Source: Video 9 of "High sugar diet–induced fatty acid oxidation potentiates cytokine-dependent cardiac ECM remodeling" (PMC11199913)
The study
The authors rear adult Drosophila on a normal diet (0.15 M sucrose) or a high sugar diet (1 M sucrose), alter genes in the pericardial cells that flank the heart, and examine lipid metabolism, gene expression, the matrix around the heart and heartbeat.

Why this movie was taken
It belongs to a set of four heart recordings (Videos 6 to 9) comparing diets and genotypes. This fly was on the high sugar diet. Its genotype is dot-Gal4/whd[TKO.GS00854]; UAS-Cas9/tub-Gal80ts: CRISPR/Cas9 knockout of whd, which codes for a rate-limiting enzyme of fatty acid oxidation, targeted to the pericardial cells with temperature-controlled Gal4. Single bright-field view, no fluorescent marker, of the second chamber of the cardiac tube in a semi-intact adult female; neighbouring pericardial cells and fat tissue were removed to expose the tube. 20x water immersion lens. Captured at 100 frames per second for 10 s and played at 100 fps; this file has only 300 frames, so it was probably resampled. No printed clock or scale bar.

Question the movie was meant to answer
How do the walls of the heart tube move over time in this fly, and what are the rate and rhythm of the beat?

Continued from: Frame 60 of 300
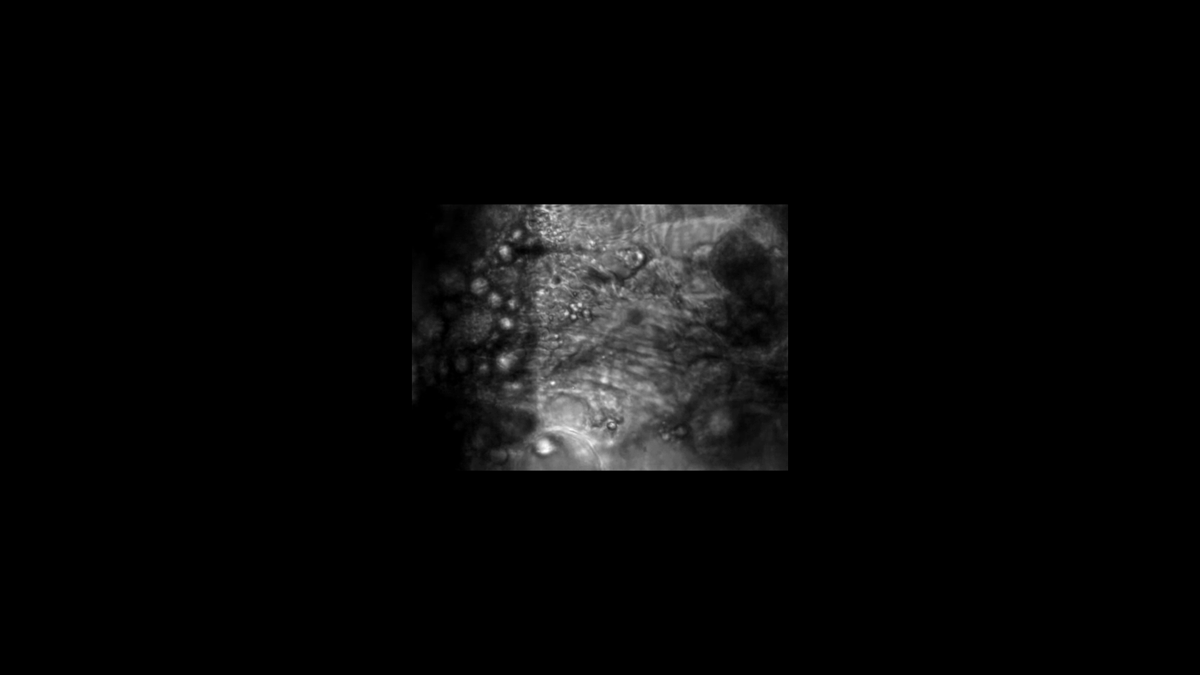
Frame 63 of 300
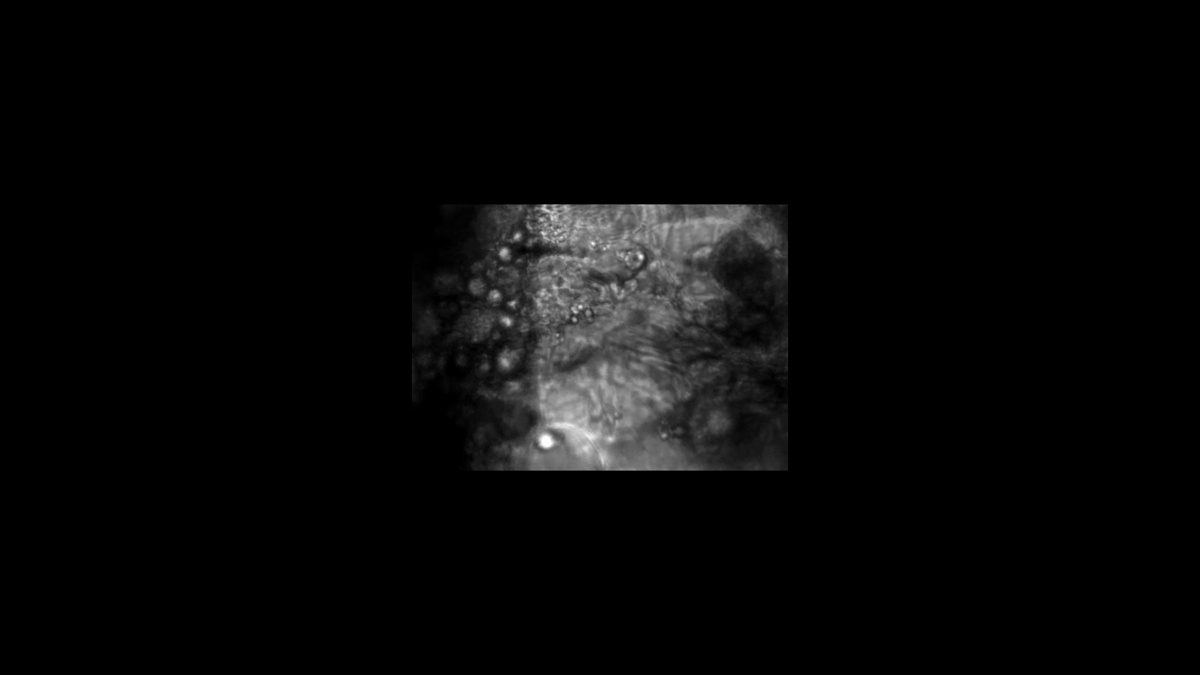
The heart begins its fourth contraction on time. The wall stays in diastole through frame 62, when the small lengthwise tug away from the dim end returns, then shortens abruptly by 63: the broad strand sheet gathers into a dark fold and the bright droplet on one flank moves toward the midline. The opposite cluster barely shifts, repeating the uneven start of the second beat, so the lag is probably a feature of local activation or tethering. Strands farther from the dim end remain partly spread while nearer wall has folded, which could mean shortening begins locally, although some detail is also lost as tissue leaves focus.

The third interval is about 18 frames. From first to fourth onset, about 54 frames cover three cycles, averaging 18 frames, or 0.6 s and roughly 1.7 beats per second if the file spans 10 s. The pacemaker therefore looks regular so far, with no missed or extra beat, but three intervals are too few to exclude intermittent arrhythmia or show any effect of whd loss.

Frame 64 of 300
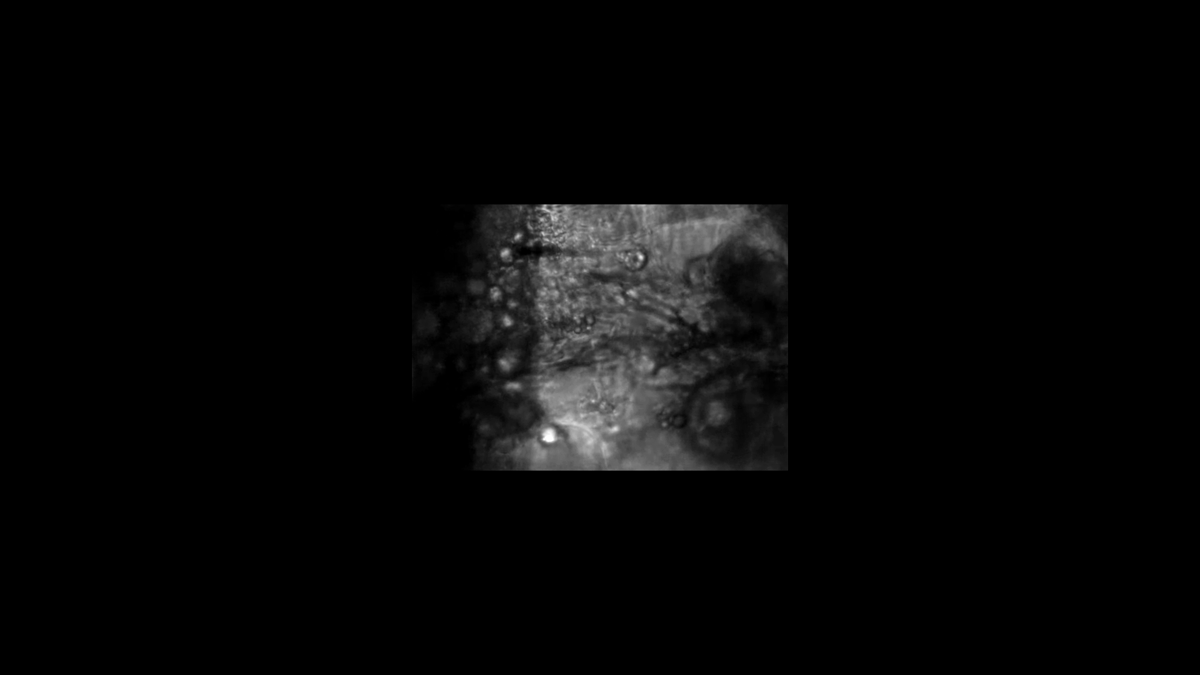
The heart drives its fourth contraction through its fast phase, and the wall now shortens from both flanks. The droplet cluster on the wall and the cluster on the opposite flank, which had barely moved by frame 63, converge on the midline, and the gap between them across the tube narrows by about a sixth in one frame. Strands farther from the dim end, still spread a frame ago, have gathered into folds. The uneven start therefore resolves within about 0.03 s if the file spans 10 s, which argues against a segment failing to contract. It may reflect brief activation delay or uneven tethering. Some newly sharp oblique strands are wall moving into focus.

Calcium has probably now recruited cross-bridges in cardiomyocytes on both sides. The sequence closely repeats frames 27 and 28, supporting consistent coordination and an average cycle near 18 frames. Plateau and relaxation of this beat are still to come.

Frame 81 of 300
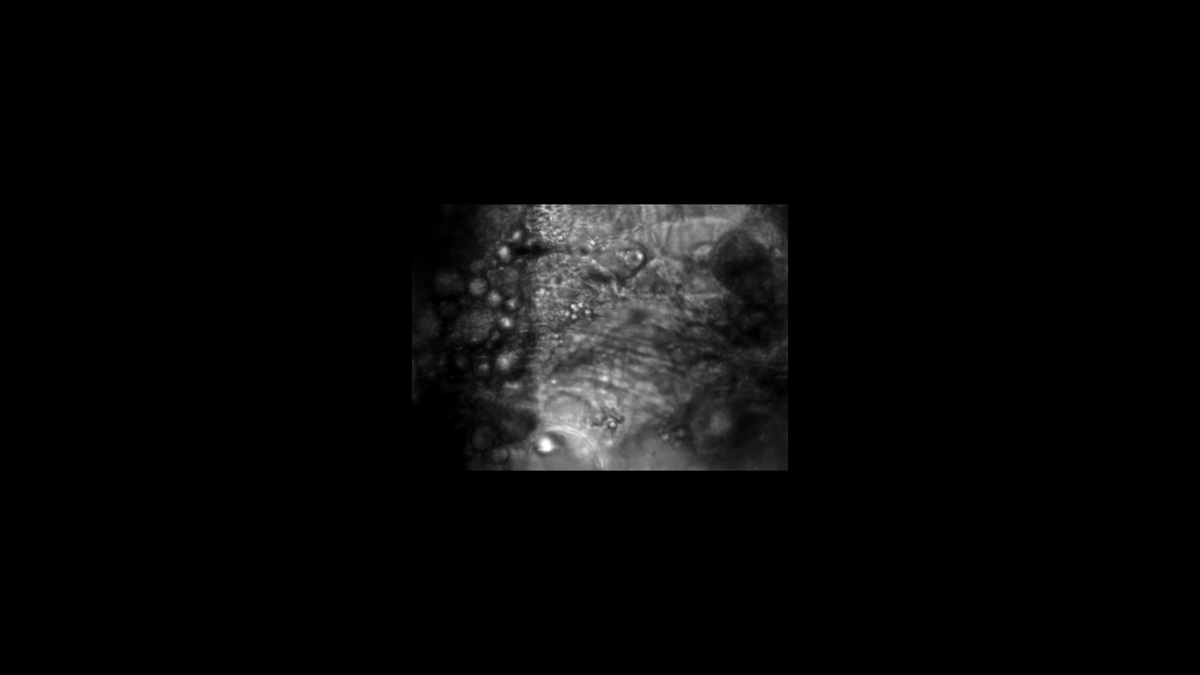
The heart completes its fourth beat and returns to diastole, with no fifth contraction by frame 81. The wall is fully compact at frame 67, with both margins sharp, is loosening by 70 and is a broad strand sheet again by 73. Droplets on the wall and the opposite cluster move apart, so the wall has recoiled, probably as calcium is cleared and stretched matrix pulls it open. It then stays almost still, resting for about 0.25 s if the file spans 10 s.

The spot among the strands brightens again between frames 73 and 75, late in settling, which strengthens the view that the opening drift was the tail of a relaxation.

The pale strand reappears at the same place in systole and is lost as the wall spreads over that area, so it is a real structure, though its tether role remains a guess.

The fourth onset was 18 to 19 frames ago, so the next beat is due, and this interval will match or slightly exceed the average. Relaxation shows no sign of failing, but rhythm still needs more beats.

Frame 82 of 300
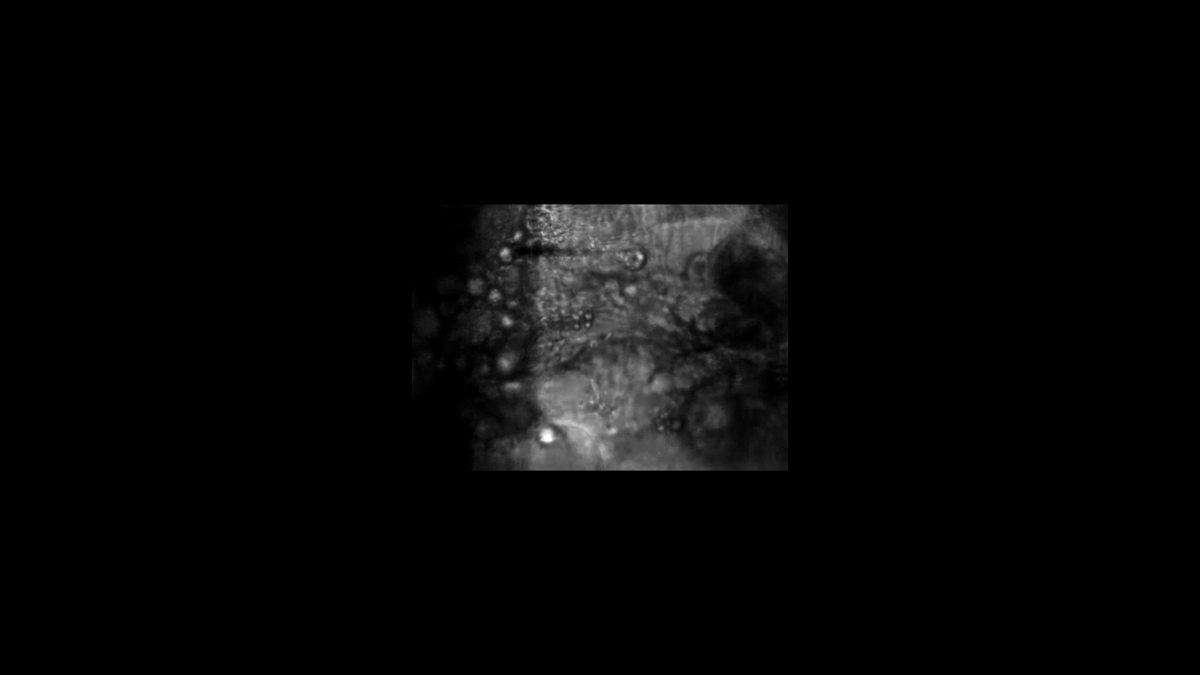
The heart begins its fifth contraction, and both flanks are already shortening toward the midline in this single frame, about 0.03 s if the file spans 10 s. The strand sheet collapses into a dark curved fold, while the droplet cluster on the wall and the clumps on the opposite flank move toward each other. Most bodies at the dim end barely shift, so the preparation is not simply sliding. Part of the lost detail is wall leaving focus.

In the second and fourth beats, the wall droplets lagged in the first frame of shortening. They still lag here: they have covered about two-thirds of their inward travel, while the bright body beside the opposite margin has covered about nine-tenths. This frame caught a later moment of the same rapid upstroke, so the delay is less obvious but supports a consistent local difference in activation or load, lasting less than a frame.

The fourth interval is about 19 frames, and four cycles span about 73, averaging 0.61 s or 1.6 beats per second on the same assumption. This small variation is near the frame resolution, so pacemaking still looks regular, though occasional arrhythmia and any whd effect remain untested.

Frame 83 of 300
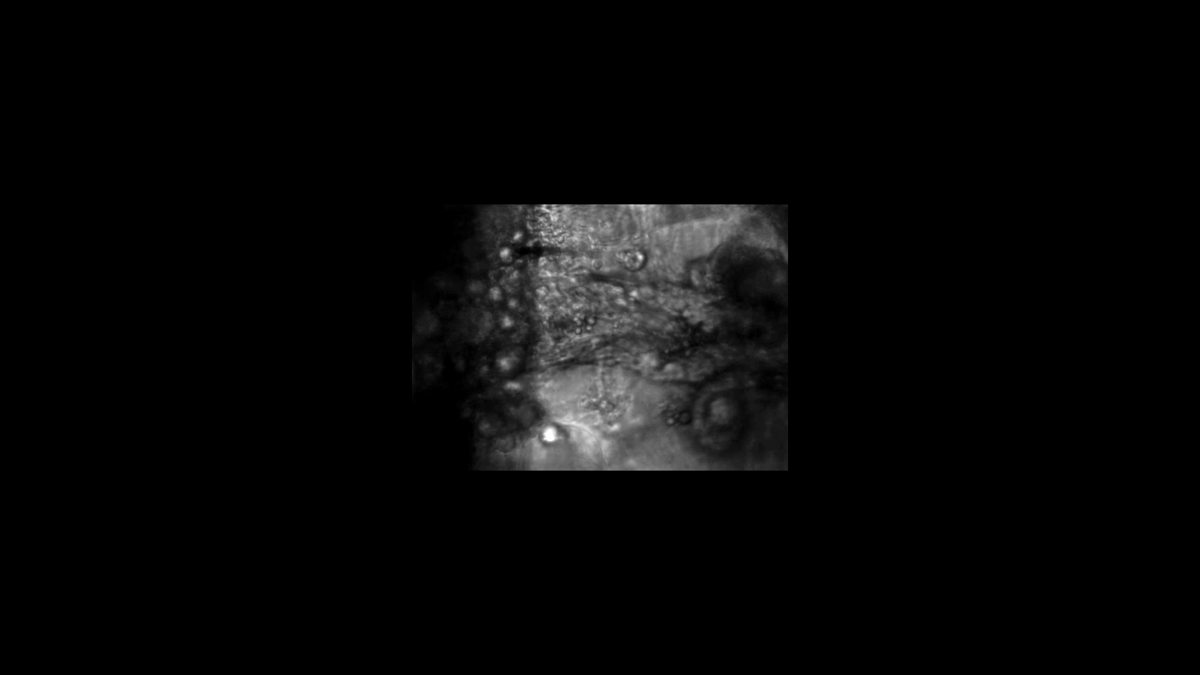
The heart is finishing the fast phase of its fifth contraction, and its wall is now nearly as compact as in earlier systoles. The loose folds of frame 82 have gathered into a granular band with both margins traceable, sharpened partly because the wall has come into focus. Droplets on the wall and the flanking cluster still converge, but the gap narrows by only about a tenth, against a sixth to a fifth at the second frame of the second and fourth beats. This beat was therefore probably caught later in its upstroke at frame 82. Most of the remaining movement is in the wall droplets, which now catch up with the opposite flank.

Shortening probably slows as cross-bridges work against stretched matrix and neighbouring segments. Droplets on the outer flank also shift lengthwise, so longitudinal pulling contributes again. The pale strand, short and oblique at frame 82, now runs straighter to the tube's edge; this fits a tether taking load, although refocusing could expose more of it. Plateau and relaxation are not yet seen.

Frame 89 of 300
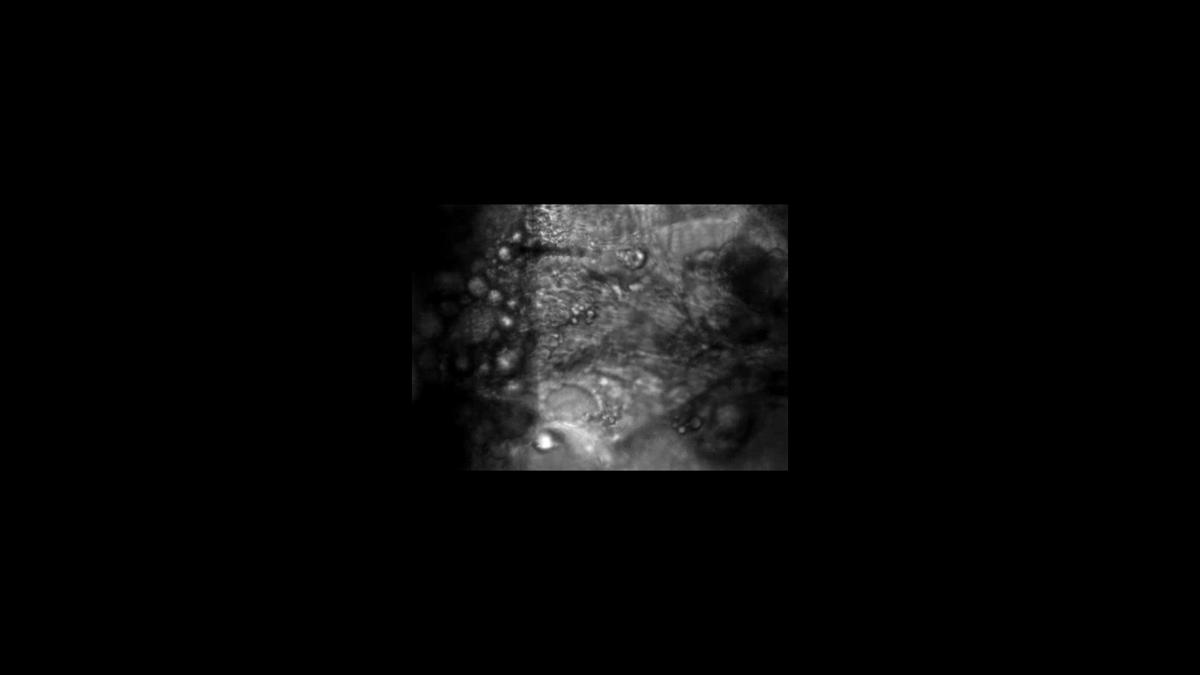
The heart completes its fifth systole, holds it briefly, then relaxes. The wall tightens slightly more into frame 84 and stays compact through 87, about 0.1 s if the file spans 10 s, before loosening at 88 and reopening strongly by 89. Droplets on the wall and the flanking cluster then move apart across the tube, so the wall is widening, although focus also changes. Shortening to first release takes about six frames, much as in earlier beats, suggesting that repolarisation and calcium removal still end each contraction on time.

At frame 88 the wall farther from the dim end is already spread while a fold persists nearer it, repeating the pattern of the third beat. This makes uneven release more likely to be a consistent feature, whether from local attachments or spreading repolarisation.

The pale strand stays joined to the droplet cluster, straight during the hold and shorter and curved as the wall recoils. It is visible before the rounded body's outline, which favours a tether over that body's edge, without showing its load. Recoil is not yet complete.

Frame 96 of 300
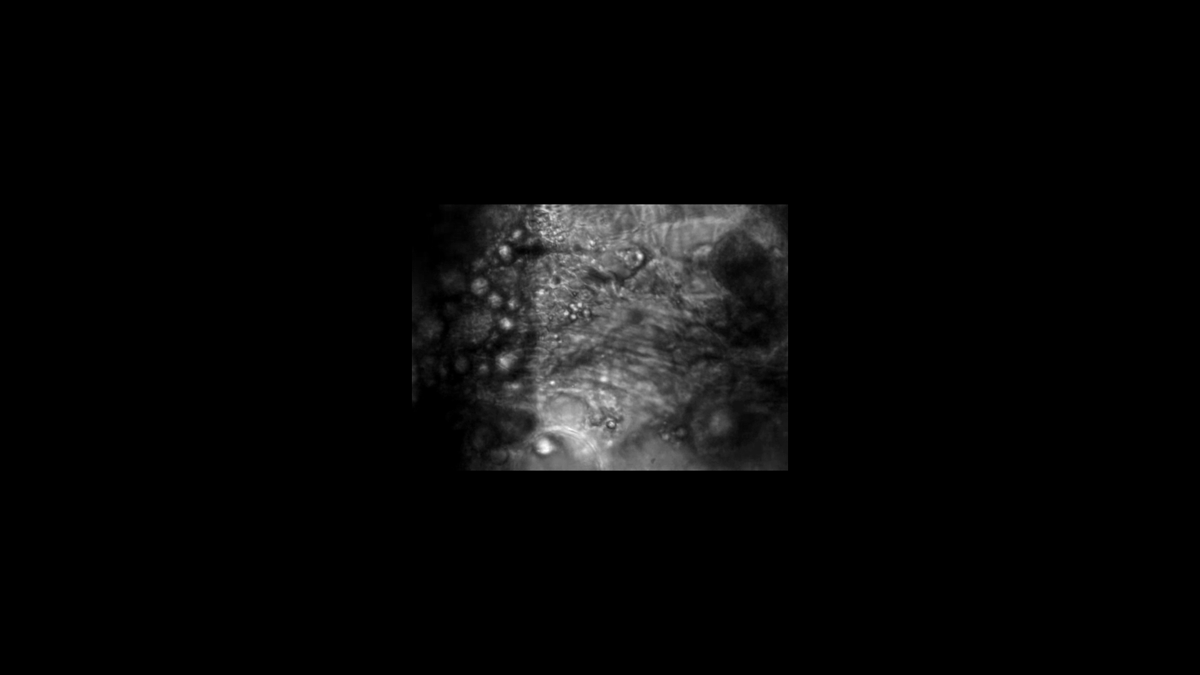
The heart completes its fifth relaxation and returns to diastole, with no sixth contraction by frame 96. The strand sheet reopens quickly to frame 90, moves less into 91, and is almost still from about 93. The wall droplets and the opposite cluster shift farther outward, so the wall probably widens as the last cross-bridges detach and stretched matrix recoils. A smaller droplet group near the cluster also moves lengthwise before stopping, which suggests that longitudinal tension is released too.

The spot among the strands sharpens again by frame 93, late in settling, in keeping with a passive tail that returns tissue to the same position and focus. The pale strand fades while the rounded body beside it stays visible, so its blurring does not show that tension has been lost.

The fifth onset was about 14 frames ago, so at the earlier 18 to 19 frame spacing the next beat is not yet due. Recovery remains complete and similarly timed, without visible residual contraction, but rhythm still needs more beats.

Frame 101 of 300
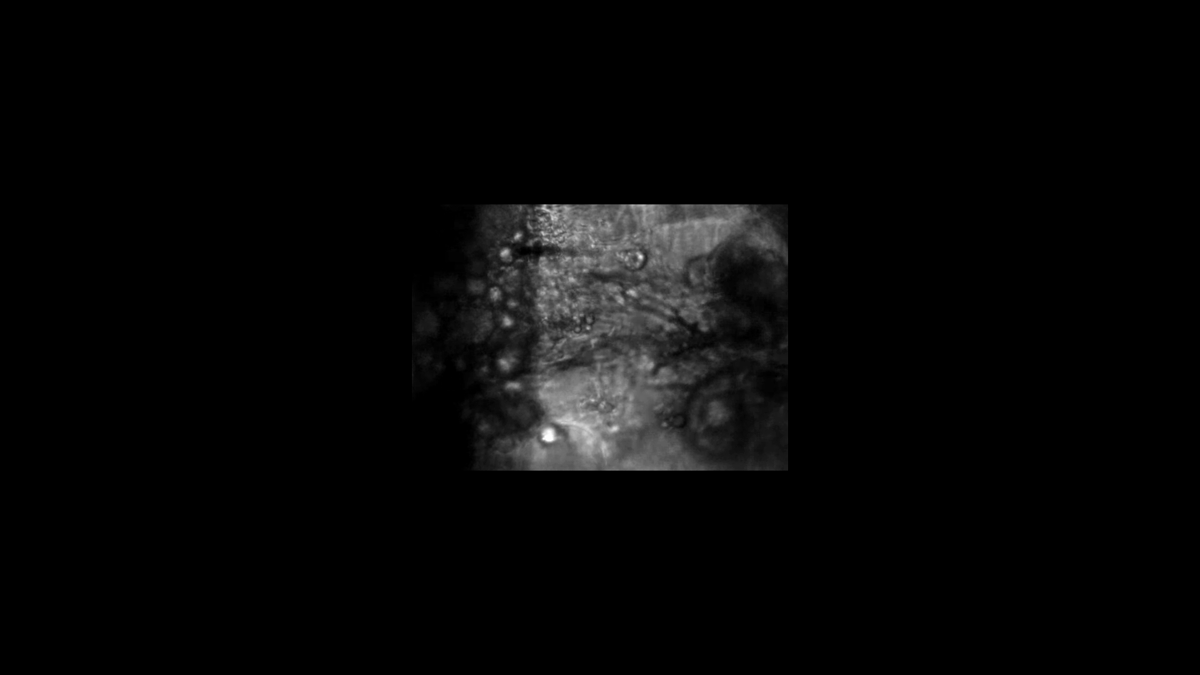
The heart stays relaxed through frame 99, when the slight lengthwise tug away from the dim end appears again, then begins its sixth contraction on time. Both flanks shorten in frame 100: the wall droplets and the opposite cluster move toward each other, and they continue by frame 101 as the strand sheet gathers into dark folds. The wall droplets again trail, having covered a little under half of their travel at frame 100 while the bright body beside the opposite margin has covered about three-quarters. The one-sided starts are therefore a reproducible lag of less than a frame, made more or less obvious by when each frame samples the upstroke. Local loading or tethering could cause it as easily as a conduction delay.

The near-stillness before onset fits polarised myocytes that a pacemaker depolarisation then triggers almost together. The fifth interval is about 18 frames. Five cycles span about 91 frames, averaging 0.61 s or 1.6 to 1.7 beats per second if the file spans 10 s. With every interval at 18 to 19 frames, pacing looks regular.

The pale strand is oblique at frame 100 and straighter at 101, repeating the fifth beat and fitting a tether drawn taut, although the droplets beside it blur as focus shifts. Plateau and relaxation are yet to come, and whd's effect remains untested.

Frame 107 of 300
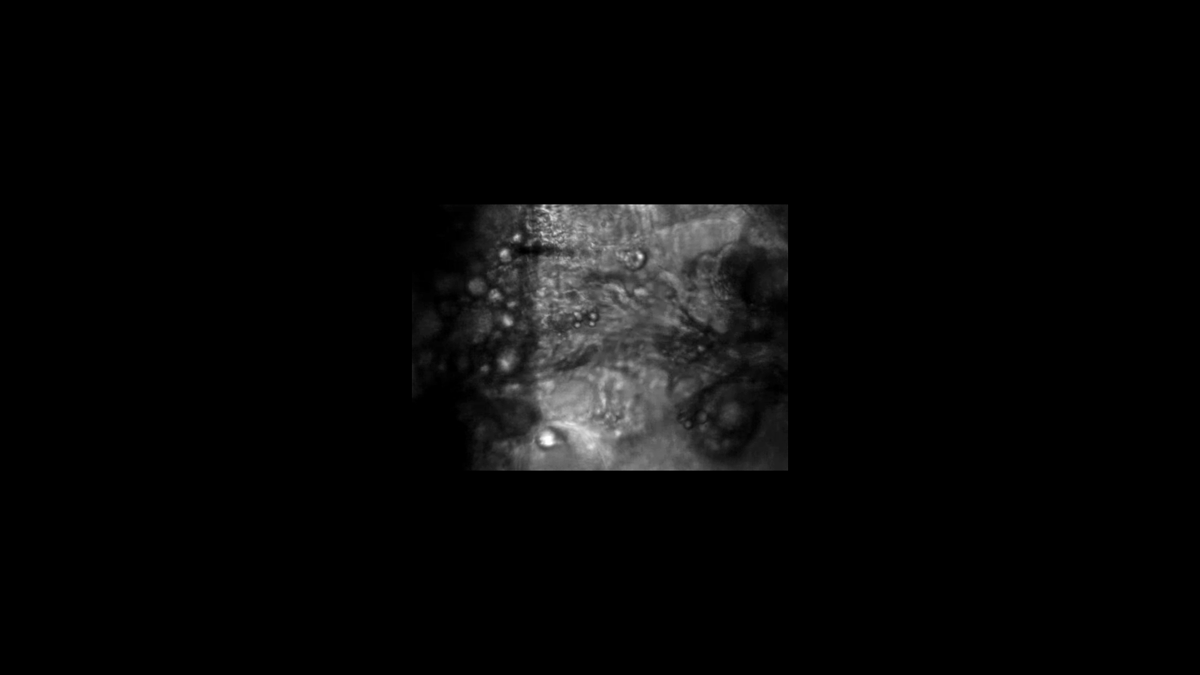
The heart completes its sixth systole and begins to relax. The wall tightens through frames 102 and 103, becoming a compact granular band, and is almost still to 105; it loosens at 106 and reopens strongly by 107. Onset to first release is again about six frames, 0.2 s if the file spans 10 s, so activation and calcium clearance probably remain consistent between beats.

At frame 106 the wall's lower margin farther from the dim end has spread while a fold persists nearer it, and part of that fold remains at 107. This third clear example strengthens a reproducible unevenness of release, without distinguishing local attachment from spreading repolarisation.

The small droplet group beside the large rounded body moves lengthwise away from the dim end and continues slowly through the hold and early release, even as the wall widens. Longitudinal tension therefore does not simply follow circular shortening; ventral fibres or a neighbouring segment may act with different timing. Diastole is not yet complete.

